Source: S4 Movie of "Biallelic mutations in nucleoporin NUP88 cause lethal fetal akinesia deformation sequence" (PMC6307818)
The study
The authors study NUP88, a component of the nuclear pore complex, in families with a fetal movement disorder, in cultured cells and in zebrafish. The fish carry the nup88 sa2206 allele, a nonsense mutation (premature stop at amino acid 244); homozygotes are called nup88-/-.

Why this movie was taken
It is one of three matching movies (wild-type, heterozygous, homozygous) of a touch-evoked escape assay at 4 days post fertilization. This one shows a nup88-/- larva. The larva is embedded in 2% low-melting-point agarose and the agarose around the tail is cut away, so the head is held and the tail is free. It is touched on the trunk or tail (the paper gives both) with a plastic pipette tip. Single panel, greyscale transmitted-light view, no fluorescent marker; head at the top, tail pointing down. Recorded at 300 frames per second (about 3.3 ms per frame if no frames were dropped; 306 frames, about 1 s). No clock or scale bar is visible in the frames supplied.

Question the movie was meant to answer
What movement, if any, does the larva make when touched, and what is its time course?

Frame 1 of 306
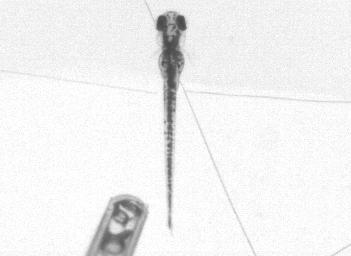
The larva is resting with its trunk and tail straight and in line with the head. It shows no bend toward either side, so the left and right axial muscles are probably both relaxed or evenly balanced, though a single frame cannot prove stillness. The pipette tip lies beside the end of the tail without touching it, making this the state before the stimulus.

In normal larvae of this age, touch on the trunk or tail fires mechanosensory neurons (Rohon-Beard cells and, increasingly, dorsal root ganglion neurons). Their signals reach spinal interneurons and hindbrain reticulospinal cells, including the Mauthner pair. Motor neurons then release acetylcholine onto one flank's muscle, giving a strong bend within tens of milliseconds or less, and crossed inhibition and spinal rhythm circuits follow it with alternating left-right swimming beats. With the head held in agarose, the free tail reports that output.

This nup88-/- larva lacks full-length NUP88, a nuclear pore protein, although maternal product may have supported early development. It has formed pigmented eyes, a straight axis and a long, tapering tail, so gross body form does not obviously preclude movement. The touch tests the whole chain from skin to muscle; a weak or absent response would not by itself locate the fault.

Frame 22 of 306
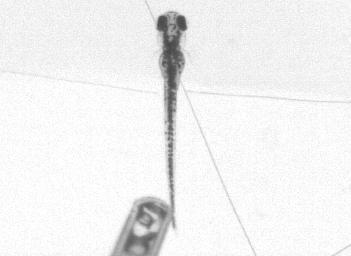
The larva has now been touched near the end of its tail but has not visibly answered. The tail stayed straight for about the first 50 ms while the pipette closed in, which strengthens the reading of a resting animal. Contact begins around frame 19 and is clear by frame 22. The last part of the tail then leans gently away from the pipette, by about as much as the tip has pushed in, while the trunk stays in line with the held head. This fits passive displacement better than a muscle-driven bend, though a weak early contraction away from the touch cannot be excluded.

Contact has lasted only about 10 ms or slightly more. Mechanosensory endings in the tail skin have probably been deformed and may already be firing, but their spikes must still travel to the cord and hindbrain, and motor commands must return to muscle. The lack of a strong bend is therefore not yet evidence of a defect in this nup88-/- larva.

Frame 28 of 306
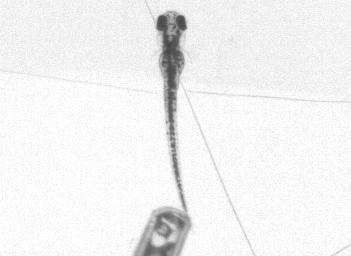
The larva still shows no clear muscle-driven response, and its tail is being carried sideways by the pipette. Over these 20 ms or so the far tail moves away from the touched side at about the pipette's own pace. The lean grows into a smooth curve that reaches forward into mid-tail, while the head and front trunk stay in line. A held, flexible beam pushed near its free end would bend this way. A C-bend driven by one flank's muscle would be expected to outrun the pipette and involve more of the trunk. Weak contraction hidden within the push remains possible. By frame 28 the pipette covers the tail's end, so the tip's motion can no longer be read.

Contact has now lasted roughly 30 ms. Fast touch-evoked escapes in normal larvae often begin within 10 to 20 ms, so this answer is starting to look late. However, the push is gradual, and mechanosensory neurons may have reached threshold well after first contact. A delay alone would not separate sensory, central and neuromuscular causes.

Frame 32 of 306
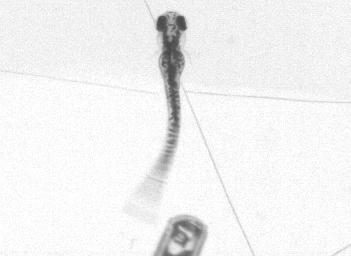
The larva's tail breaks away from the pipette and whips toward the touched side, a swing that muscle probably drives. Until frame 30 the tail still rode on the pipette. By frame 31 its rear is swinging back, and by frame 32 it has crossed the midline, smearing over roughly a head's width in one exposure. The front of the free trunk lags: it still moves away from the touched side at frame 31 and bows that way at frame 32, while the rear curls back. Recoil of the bent tail as it slips off the pipette may have started the swing, but it would not readily give this speed and overshoot.

The direction is unexpected. In younger larvae, at 30 to 34 hours, needle touch always bent the body first away from the touch (PMC4904276). Here an earlier contraction on the far flank could be hidden in the push, making this the second half-cycle, or the touched flank may really have contracted first. The frames cannot decide.

The free swing starts about 40 ms after first contact, but a gradual push and a tail pinned by the pipette leave the neural latency uncertain. In this nup88-/- larva, touch sensing, central relay, neuromuscular transmission and contraction probably all work well enough to start a vigorous movement. Mauthner involvement, normal strength and sustained swimming remain untested here.

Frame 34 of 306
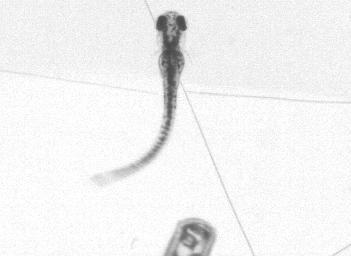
The larva completes its first bend toward the touched side and is already starting to unbend. By frame 33 the far tail points about 75° from the body axis, only some 7 to 10 ms after the swing began. By frame 34 its tip has started back toward the midline, more slowly than it came. The pipette is clear of the tail, and elastic recoil could not carry it so far past its resting line, so force from one flank's muscle is now the firm reading.

The curve is deepest in mid-tail. As the tip reverses, the trunk just outside the agarose still shifts toward the bent side, so the segments are not moving in step. The return may reflect fading contraction and elastic recoil, or crossed spinal circuits beginning to drive the opposite flank; crossing the midline into a strong opposite bend would favour the latter. This nup88-/- larva can therefore produce a large, fast bend, but rhythmic swimming is not yet shown.

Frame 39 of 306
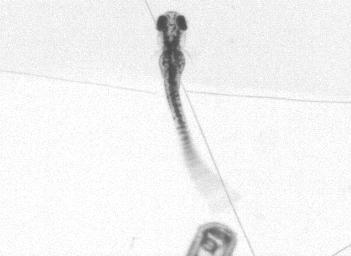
The larva answers its first bend with an equally vigorous bend to the opposite side, so motor drive has almost certainly switched flanks. The tail sweeps back through the midline around frame 36 and reaches a far-tail angle of roughly 70° by frames 37 to 38, about 15 ms after the first peak. The pipette is not touching it, and recoil alone would mostly return a water-damped tail toward straight. This favours crossed alternation over the fading-contraction reading left open earlier.

The front trunk leads: by frame 36 it already curves to the new side while the tail tip trails, giving a head-to-tail wave. Probably motor neurons fire in sequence down the cord, with water drag adding to the tip's lag.

By frame 39 the tail is swinging back again. This nup88-/- larva can therefore make one left-right cycle at a pace equivalent to about 30 Hz, within the range known for larval swimming; whether it sustains the rhythm is still open.

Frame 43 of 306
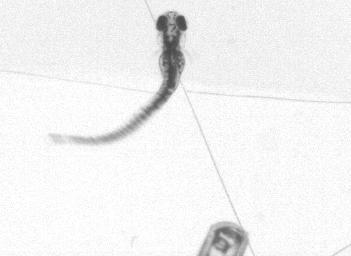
The larva drives a third strong bend, back to the touched side, so its spinal circuits have now switched flanks at least twice and a rhythm is emerging. The tail crosses the midline at frame 40, and by frame 43 its far end lies roughly 90° from the body axis, at least as far as in the first bend. The tip is less smeared by frame 43, so the swing is slowing near its limit. That comes about 33 ms after the first peak, keeping the pace near 30 Hz, with no visible weakening of motor drive or contraction.

Here the new curve appears in mid-tail while the front trunk still leans the other way; the trunk at the agarose edge bends sharply only by frame 43. The strict head-to-tail order I read from the previous half-cycle therefore does not hold cleanly. Stored elastic energy, water drag and the clamped front probably help shape this sequence, so visible curvature need not match motor neuron firing order. Longer swimming remains unproven.

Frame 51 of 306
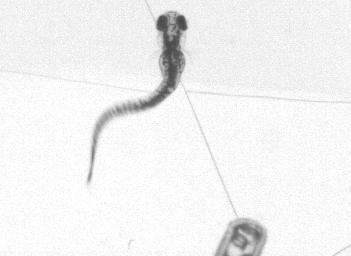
The larva breaks its regular beat: instead of whipping back across the midline, it holds and then deepens the front-trunk bend toward the touched side while its far tail curves the opposite way. The third bend peaks around frames 43 to 44. The far tail then returns, quickly at first and more slowly by frame 48, leaving the tail nearly straight but slanted. By frames 50 to 51 the mid-tail is sweeping further toward the touched side, and the body forms a strong S.

Over 20 ms after the peak, the tail still has not crossed the midline, although earlier crossings took about 10 ms, so the pace near 30 Hz has not held.

The touched flank in front is probably still active or has been driven again. The rear curve could be opposite-flank contraction, as in a travelling swimming wave, or tail lagging in the water; both may contribute. One irregular half-cycle cannot be assigned to NUP88 loss, especially with the head clamped.

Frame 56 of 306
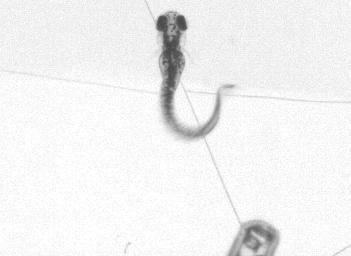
The larva finally drives its fourth bend, away from the touched side, and it is the largest so far: by frame 56 the far tail has swung round until most of it points headward, nearly 180° from its resting direction, against 70 to 90° before. Motor drive and contraction are therefore not fading. The half-cycle is slow, with the tail tip crossing the midline around frames 54 to 55, over 30 ms after the third peak, but the sweep itself takes only about 10 to 13 ms.

The rear curve left open at frame 51 grows into this bend, which favours opposite-flank contraction over lag alone. It strengthens while the front trunk is still flexed toward the touched side; the front straightens only from frame 54. Restrained larvae can struggle with tail-to-head waves and large bends, so the circuit may have changed mode, though one bend cannot show this. The outward-trailing tip at frame 56 probably reflects water drag.

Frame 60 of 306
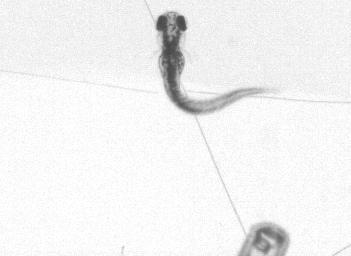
The larva keeps its fourth bend, away from the touched side, but the bend moves headward: at frame 56 the tightest curve lay in mid-tail, and by frame 60 the trunk flexes sharply just outside the agarose while the rear tail has uncurled to point roughly at right angles to the body. The front's late flexion suggests its muscle is now contracting on that flank after the rear, strengthening the struggle-like, tail-to-head reading, although the clamp would also concentrate bending there.

The tail tip stays almost in place until about frame 59, then flicks outward by frame 60. The rear now curves slightly toward the touched side, from either water drag and recoil or the start of the next contraction.

The tail also rolls about its long axis, since from frame 57 it looks broader, with two separated pigment rows, probably the dorsal and ventral stripes of its flank. Uneven dorsal and ventral muscle force or water load could cause this twist.

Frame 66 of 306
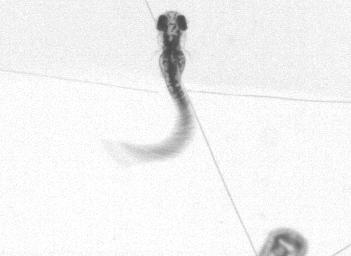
The larva drives its fifth bend, back toward the touched side, so its motor circuits have switched flanks again. The slight rear curve left open at frame 60 deepens by frame 62, then throws the tail across the midline around frames 64 to 65. By frame 66 the far tail points roughly 90° to the touched side and is still smeared by motion. Such overshoot favours contraction of the touched flank, with recoil and water drag assisting.

The new curve appears in the rear and grows into mid-tail while the front trunk flexes a little further the opposite way, to about 98° by frame 62, and straightens mainly from frame 64. For a moment the two flanks thus seem to pull at different levels of the body. This again suits a struggle-like, tail-to-head order, although the clamp could also delay the front.

This midline crossing comes about 33 ms after the previous one, against 13 to 15 ms between the first three and nearly 50 ms across the hold in the third bend. The nup88-/- larva is now making slower but powerful strokes. The roll has also reversed: the two pigment rows merge into a narrow line by frame 62, so the twist was brief.

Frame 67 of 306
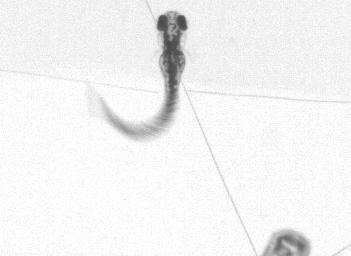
The larva is still powering its fifth bend toward the touched side. In about 3 ms the far tail swings from roughly 90° to about 145° from its resting direction, so that it now points obliquely headward. This exceeds both earlier bends to this side, so contraction on the touched flank is still strong well after the touch. The body remains smeared, so the stroke has probably not peaked.

The front trunk loses its opposite flexion in the same interval and comes back into line with the head, turning the S into a single curve through the free tail. This extends the tail-to-head sequence, but the front is only straight, not yet bent toward the touched side. Its opposite-flank muscle may be relaxing with elastic recoil, or touched-flank contraction may be reaching it; continued bending past the midline would favour the latter.

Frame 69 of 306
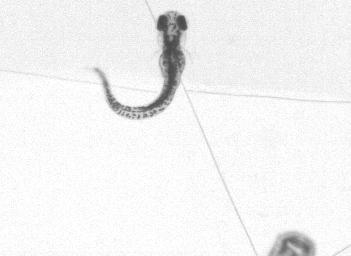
The larva brings its fifth bend to a peak, and the front trunk joins in. By frame 68 the body just outside the agarose has passed the midline and curves toward the touched side, making a broad U through the free tail. This favours touched-flank contraction reaching the front, the alternative left open at frame 67, over simple relaxation. The front again bends last, although pull from the moving tail and the clamp may contribute.

Most of the movement is over by frame 68. The shape then barely changes and the pigment pattern sharpens, so muscle force is probably now balanced by body stiffness and drag. This peak comes roughly 40 ms after the fourth, keeping the strokes slow.

The tail tip hooks outward, which could be drag or early opposite-flank contraction. Two pigment rows reappear along the broadened tail, so the body rolls again, now during a bend to the other side; twisting may accompany these large strokes.

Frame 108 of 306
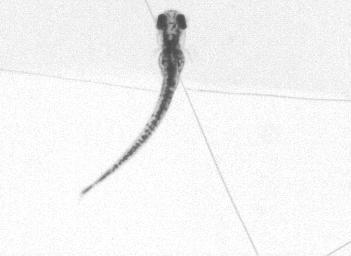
The larva stops beating after its fifth bend and spends most of the next 130 ms slowly unbending. First, however, the bend moves headward: the trunk just outside the agarose flexes further toward the touched side, from about 70° to 84° by frame 72, while the rear tail uncurls. Front muscle on that flank is probably still active, the same rear-then-front order as in the fourth bend, although drag from the uncurling tail could add to it.

The far tail then returns from pointing headward to about 90° by frame 82, 75° by frame 89 and 50° by frame 108. It slows as it goes, and there is no sixth bend across the midline. Earlier strokes crossed in about 10 ms, so alternating motor drive has probably ended, with elastic recoil working against water drag. The outward tail tip forms a shallow reverse curve at frame 75, then largely straightens, so any opposite-flank contraction there never grew into a stroke. Touched-flank muscle may also be relaxing gradually. The roll subsides as the pigment rows merge.

The vigorous phase lasted about 130 ms in this nup88-/- larva. The matching wild-type larva beats for over 400 ms, but its tail meets the pipette more than once, so this one pair cannot show that the mutant bout is abnormally short.

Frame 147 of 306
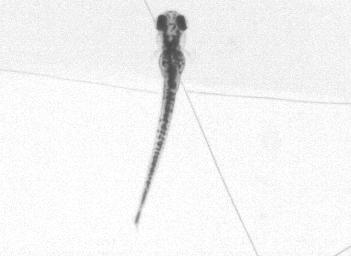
The larva sends out no new stroke; over another 130 ms or so it keeps unbending and then almost stops short of straight. The far tail's angle from the body axis falls from about 50° to 25° by frame 127 and 17° by frame 141, but barely changes by frame 147. The tail never crosses the midline, and the free body keeps one smooth curve toward the touched side, so the rear opposite-flank contraction I raised earlier gains no support here.

Alternating motor drive is probably silent. Elastic recoil against drag would slow near the resting line, but the nearly complete halt at about 15° suggests something else also holds the tail. Weak tonic activity on the touched flank, perhaps in slow fibres, or incomplete muscle relaxation could do this; so could a changed mechanical set at the agarose edge. Continued drift to straight would favour slow relaxation, but this nup88-/- larva's ordinary resting variation is unknown.

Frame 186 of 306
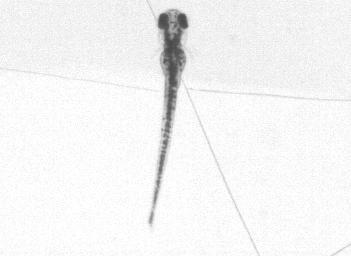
The larva holds its slight bend toward the touched side for about another 65 ms, then straightens further without a stroke. The far tail stays near 16 to 18° until about frame 170, wavering by only a degree or two. It then drifts to roughly 10° by frame 186, moving somewhat faster toward the end.

Elastic recoil against drag alone should keep slowing, so a pause followed by a quickening return suggests that the balance of forces changed. Weak tonic activity in touched-flank muscle, perhaps in slow fibres, could have held the tail and then faded. However, around frames 157 to 164 the whole field, head included, shifts slightly sideways, so the dish or camera was nudged shortly before the return resumed. If the dish moved, water set in motion could have pushed this thin, flexible tail, and the timing does not by itself point to muscle. A fixed new set at the agarose edge now looks less likely as the main cause of the pause.

The free tail straightens as one smooth curve, with no travelling wave. In this nup88-/- larva, rhythmic drive has therefore given no visible stroke for nearly 400 ms, and posture is still recovering.

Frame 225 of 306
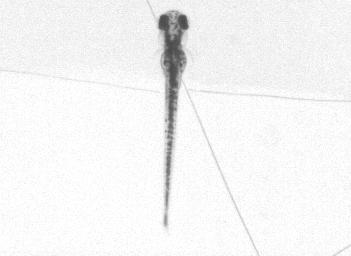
The larva nearly completes the recovery of its posture: over about 130 ms its tail returns almost to the body axis, with no new stroke. The far tail's angle falls from about 10° to 3°. Most of this happens by frame 212, after which movement nearly stops, without crossing the midline.

This smooth, slowing approach is what an elastic body released in water would show, so whatever held the tail during the earlier pause, muscle or moving water, has largely gone. Opposite-flank contraction is not needed to explain it, although weak activity cannot be excluded. The near-complete straightening also argues against a large lasting set at the agarose edge.

In this nup88-/- larva, the strong left-right bout was followed by roughly half a second of return to near-rest after the fifth peak. The larva can therefore both start and end a touch response. The wild-type and heterozygous larvae in the matching movies also unbend slowly, over a few hundred milliseconds, after their last stroke, so slow settling is not peculiar to this larva.

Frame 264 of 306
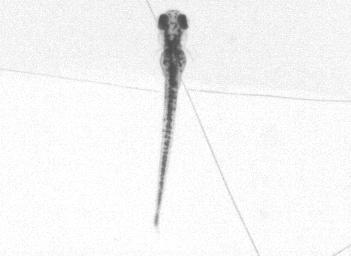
The larva does not stay straight: its tail comes within about 2° of the body axis by frames 229 to 233, then drifts back toward the touched side. Over the next 100 ms or so, the far tail's angle rises to 7 or 8°, still increasing at frame 264.

Elastic recoil should not carry a tail away from its resting line, and the pipette has left the field. Weak touched-flank contraction, perhaps in slow fibres driven by a few motor neurons, is a reasonable guess. Residual water flow could do the same to such a flexible tail, although the field makes no clear new shift as this lean begins.

The movement is over a hundred times slower than the escape strokes, and the free tail leans as one gentle curve without a travelling wave. It therefore looks like a postural adjustment or drift in this nup88-/- larva, not a renewed swimming bout, though it could precede one.

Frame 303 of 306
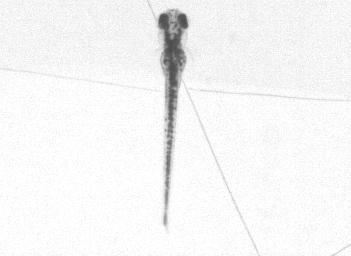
The larva's slow lean toward the touched side fades without becoming a stroke. The tail holds near 7 or 8° until about frame 277, then drifts back over roughly 85 ms to about 3°, close to its posture at frame 225. It moves as one gentle curve and does not cross the midline, so the renewed bout I allowed for at frame 264 does not follow within this record.

A small lean that rises, holds and falls fits a brief, weak contraction of touched-flank muscle, probably slow fibres, followed by elastic recoil as the force fades. Residual water flow could still produce the same sway.

Over this 1 s recording, the nup88-/- larva answers touch with five strong alternating bends in about 130 ms, then shows only slow postural change. Its touch-to-muscle pathway therefore works, but whether the response is delayed, short or irregular must be judged against the wild-type and heterozygous movies, and against more larvae.

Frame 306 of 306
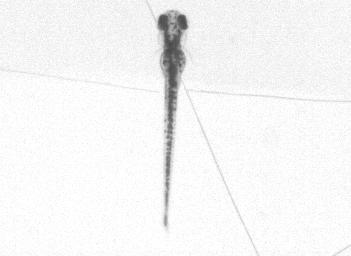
The larva stays at rest through the last 10 ms of the record. Its tail keeps the same nearly straight line, within about 3° of the body axis on the touched side, and neither the front trunk nor the tail tip starts a new curve. Earlier strokes carried the tail across the midline in about this time, so rhythmic motor drive is probably still silent, although so short an interval could not reveal a slow postural drift like the one before it.

The nup88-/- larva has now gone almost 800 ms since its fifth bend without another stroke. The single touch therefore evoked one brief bout that ended on its own, and the larva came back close to its starting posture. The record cannot show whether it would answer a second touch as strongly.

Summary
In normal larvae, touch excites mechanosensory neurons in the skin. Hindbrain and spinal circuits then drive left and right axial muscle in alternation, and elasticity and water drag shape the bends. This nup88-/- larva rests straight until the pipette reaches its tail (frame 19, about 60 ms), and the tail is at first pushed along with it. About 40 ms after contact (frames 30-31), it breaks free and whips toward the touched side, reaching roughly 75 to 80° by frame 33. Opposite bends follow at frames 37-38 and 43-44, a pace near 30 Hz. Muscle on the two flanks is therefore almost certainly being driven in turn.

The beat then becomes slower and larger: the fourth bend (frame 56) nearly reverses the far tail, and the fifth peaks around frames 68-69 (about 227 ms). Strokes stop about 130 ms after they began. The tail straightens over the next half second, pausing near 16 to 18° on the way, then makes one small, slow lean toward the touched side before ending within about 3° of straight.

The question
The movie answers the question clearly for this larva and this touch. The larva makes a vigorous response: five visible alternating bends starting about 40 ms after contact and lasting about 130 ms, then slow straightening without another stroke. Frames 19-32 show contact and onset, frames 33-69 the bends (frames 39 and 66 catch two strokes in motion), and frames 69-225 the recovery; frames 225-306 add only slow drift.

It only partly gives neural latency, because the gradual push hides when sensory neurons reached threshold and pins the tail. The delay is not obviously long: taking the same frame rate, the heterozygous larva in the matching movie waits about 40 ms and the wild-type larva about 100 ms after first contact under similar slow pushes. Their bouts are longer, about 200 ms in the heterozygote and over 400 ms in the wild-type, which makes about a dozen bends. Both controls meet the pipette again during the bout, however, and each genotype is one larva. Whether loss of full-length NUP88 shortens or weakens the response needs many larvae and an equal stimulus.

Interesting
1. The first free swing goes toward the touched side. At 30 to 34 hours, needle touch turned larvae away from the touch in every case (PMC4904276), and in both matching control movies the first fast bend goes away from the pipette. An away-bend may be hidden in the push here, or the tail may simply have slipped off the pipette and recoiled as muscle took over. The direction is certain; its cause is not. A brief touch that does not hold the tail, repeated on both sides with motor nerve recording, would decide.

2. The rhythm changes mid-bout. Midline crossings are 13 to 15 ms apart at first, then nearly 50 and 33 ms, while bends grow, the rear bends before the front, and the body rolls (frames 57-60 and 68-69). The circuit may have switched from swimming to struggling; restrained larvae are known to make slow, powerful struggling movements (PMC6449080). I am confident of the slowing, less so of the switch, because the clamp also shapes the bends. The wild-type larva makes similar slow, large, rolling strokes, so this is no sign of a mutant defect. Paired motor nerve recordings along the body in paralysed larvae would show the firing order without mechanical effects.

3. The tail pauses near 16 to 18° (about frames 141-170) and later leans again (about frames 233-303). Weak slow-fibre activity is plausible, but the whole field is nudged slightly around frames 157-164, so moving water is a real alternative for the end of the pause. Muscle recordings with tracer particles in the water would separate them.

